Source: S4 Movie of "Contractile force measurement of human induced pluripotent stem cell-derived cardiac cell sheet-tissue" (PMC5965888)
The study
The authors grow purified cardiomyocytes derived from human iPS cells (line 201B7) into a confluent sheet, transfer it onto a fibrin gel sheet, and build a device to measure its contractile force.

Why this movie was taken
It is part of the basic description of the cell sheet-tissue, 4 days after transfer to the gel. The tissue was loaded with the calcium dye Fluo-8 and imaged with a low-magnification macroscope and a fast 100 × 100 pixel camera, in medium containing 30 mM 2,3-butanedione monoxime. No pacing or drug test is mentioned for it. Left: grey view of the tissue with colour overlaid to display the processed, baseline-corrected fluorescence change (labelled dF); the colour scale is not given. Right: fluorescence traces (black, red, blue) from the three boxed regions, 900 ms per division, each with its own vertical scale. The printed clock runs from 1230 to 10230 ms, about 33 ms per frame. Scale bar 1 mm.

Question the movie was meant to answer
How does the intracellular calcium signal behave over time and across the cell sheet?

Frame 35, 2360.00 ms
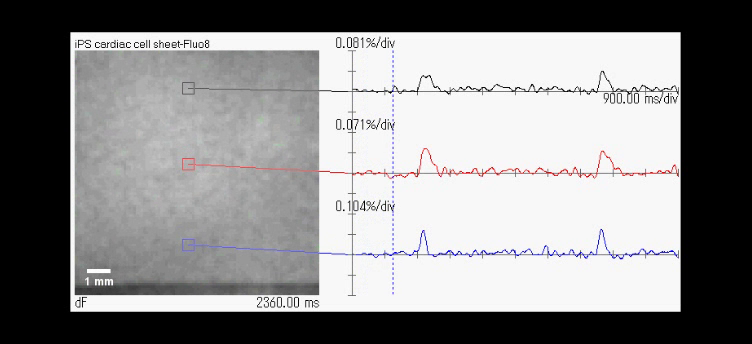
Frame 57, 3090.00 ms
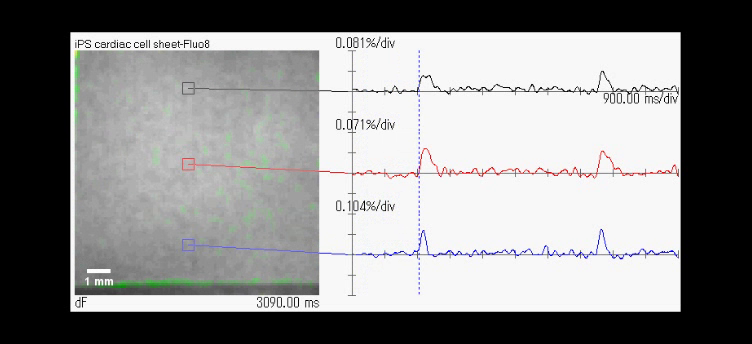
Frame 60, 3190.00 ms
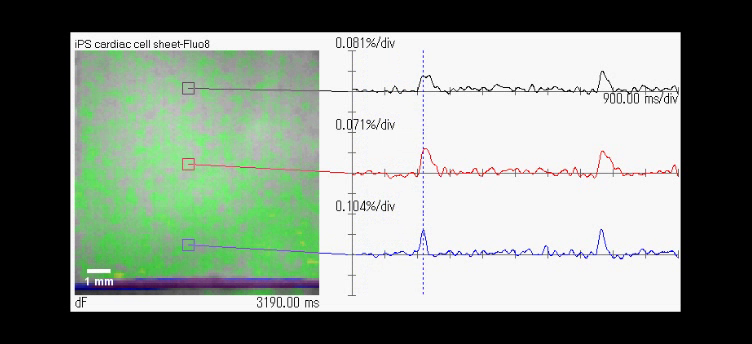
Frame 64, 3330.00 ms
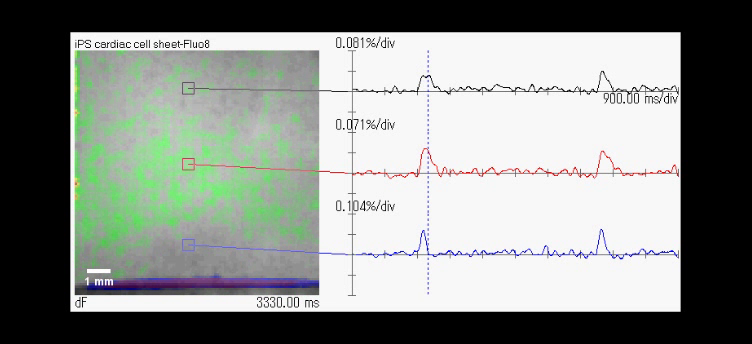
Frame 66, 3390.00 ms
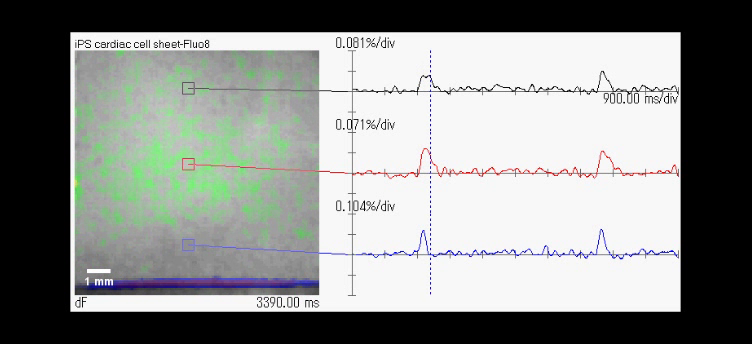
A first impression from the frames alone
One small site keeps reappearing before, during and between beats. Frames: a Fluo-8 speck recurs at nearly the same place in many separate diastolic frames (for example 8, 78, 132, 139-140, 147, 155, 163, 170, 247, 255, 263). A patch lies close to it among the first at both onsets (57 and 205), and it lingers late in beat 2 (217, 224). The notes treated most diastolic specks as shifting noise. Inference: it could be a cell cluster with leaky stores and spontaneous local release, or a slowly recovering cluster. Rivals are a locally bright spot whose noise crosses an unnormalized dF threshold more often, or a contrast edge moved by vibration. No spread from it is visible, so it is not shown to be a pacemaker.

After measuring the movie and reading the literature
A recurring speck is probably a baseline offset
One tiny spot in a lab-grown heart-cell sheet does light up again and again between beats, but at least seven other spots do too, and the flashes are best explained as ordinary camera noise riding on a small fixed offset, although this could not be tested on the raw data.

A quiet cardiac sheet should show little calcium signal between beats. The first reader saw one small spot that kept lighting up in diastole, appeared early at both beats and lingered, and proposed leaky calcium stores. The decisive tests (raw fluorescence with another F0, blocked release, cell resolution) cannot be run on this movie, so what follows about cause is inference.

The recurrence is real. On the 100 x 100 camera grid the site is coloured in 65 of 221 diastolic frames, the mean pixel in about one, and it returns in 4 of 4 diastolic stretches. Uniform noise never exceeded 15 frames, and noise scaled to displayed brightness reached 20.

It is not one special place. Seven other listed sites behave alike, and hot pixels chosen in one half of diastole are hot in the other (about 18 frames vs 0.6). Of these, 97-98% also stand high above their neighbours during beats, in a pattern that repeats from beat 1 to beat 2 (r = 0.76). Something fixed lifts these pixels at all times.

The flashes carry no visible signature of release: 19 at the site match 222 elsewhere in width, time course and height, though blur makes that test weak. Threshold exceedances fit ordinary spread with a raised mean. In simulation, a frozen offset of 0.9 noise SD reproduces the number of hot pixels (42 vs 44), the quiet fraction and the link with systolic excess; gain alone and sparse random release events do not. The site crosses the colour threshold early in 2 of 2 beats but reaches half of its own peak at frames 59 and 208, where the medians are 59 and 207, as an offset would make it. The longer tail, in 2 of 2 beats, fits both an offset and slow recovery.

Three results go against me. The site recurs more than pixels with the same systolic excess (65 vs a median of 4, next 42). The 0.9 SD model overshoots the most active pixel (123 vs 65 frames). The offset inferred from diastole, about 40 units, exceeds the systolic excess of 22. The model therefore explains the population better than this site.

The 5 Hz border flicker is genuine but only weakly and negatively related to the site. I put a fixed offset or mild gain lifting noise over threshold at about 75% for an offset-led cause, and local release at about 10%. The paper reports only synchronized transients. Known diastolic release was seen by cell-resolved scans under isoproterenol plus caffeine (PMC6062622). Nothing biological is left as new.

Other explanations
- Spontaneous local calcium release, about 10%. For: fixed site, repeated flashes, count above what its systolic excess predicts. Against: flash width, time course and height equal those elsewhere (processing blur at 33 ms frames makes this test weak); no larger fitted variance; no visible spread; randomly placed release sites in the simulation do not reproduce the link with systolic excess. Release sites that also have larger transients were not simulated.
- Pixel gain or brighter dye with larger unnormalized dF, about 8% as main cause. For: site at the 97th percentile of brightness, count vs local brightness Spearman 0.44; a gain model gives the right beat-to-beat r at gain SD 0.3 (0.80) and matches the low matched median (4.5 vs 4). Against: it gives only 0.3-2.9 pixels at 30+ frames (observed 44) and maxima of 27-38; site is only at the 69th percentile of local brightness. A mixture of gain and offset was not fitted.
- Slowly recovering cluster, about 4%. For: half-off later in 2 of 2 beats. Against: an offset would also lengthen the tail, and flashes occur in late diastole.
- Contrast edge moved by vibration, about 1%: 5 Hz flicker is real but weakly and negatively related to the site; count vs brightness gradient -0.03.
- Video compression, about 2%: leaves faint residual steps; not shown to recur at one site.
- Pacemaker: not supported, half-peak not early in 2 of 2 beats.

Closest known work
- PMC13723642 (opened, passages; nearest opened for the artefact): optical-mapping guide covering uneven dye, motion artefact and low signal-to-noise. Same class of limitation; the passages read do not describe recurrent single-pixel flashes from a baseline offset.
- PMC6062622 (opened, passages; nearest opened for the biology): spontaneous diastolic Ca2+ waves in rat trabeculae under isoproterenol plus caffeine, by line scan. Differs: cell-resolved, drug-provoked, distinct waves.
- PMC12221671 (opened, passages): spontaneous diastolic Ca2+ release in RyR2-R420Q mouse hearts; differs in species, mutation and scale.
- PMC9783237 (abstract only, a check, not opened): fixed offset and gain patterns in CMOS sensors; no cardiac dF.
- PMC5965888 (source; opened): synchrony only.
Left as new: nothing biological; only a caution for reading this movie's colour overlay.

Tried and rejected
Uniqueness of the site (7 other listed sites alike). Uniform noise (maximum 9-15 vs 65) and brightness-scaled noise (12-20). Pure gain (maximum 27-38). Sparse, randomly placed release events (Spearman 0.03 vs 0.53). Border vibration. Brightness gradient. Larger noise variance at the site. Distinct event shape. Earliest activation (half-peak not early). Positive control: the same measure shows 2 of 2 beats (peaks 6,716 and 6,114 of 7,418 pixels) and finds the site without being told where. Interior blue in diastole: 37 pixel-frames vs 9,294 green, so display thresholds or baseline are not symmetric.

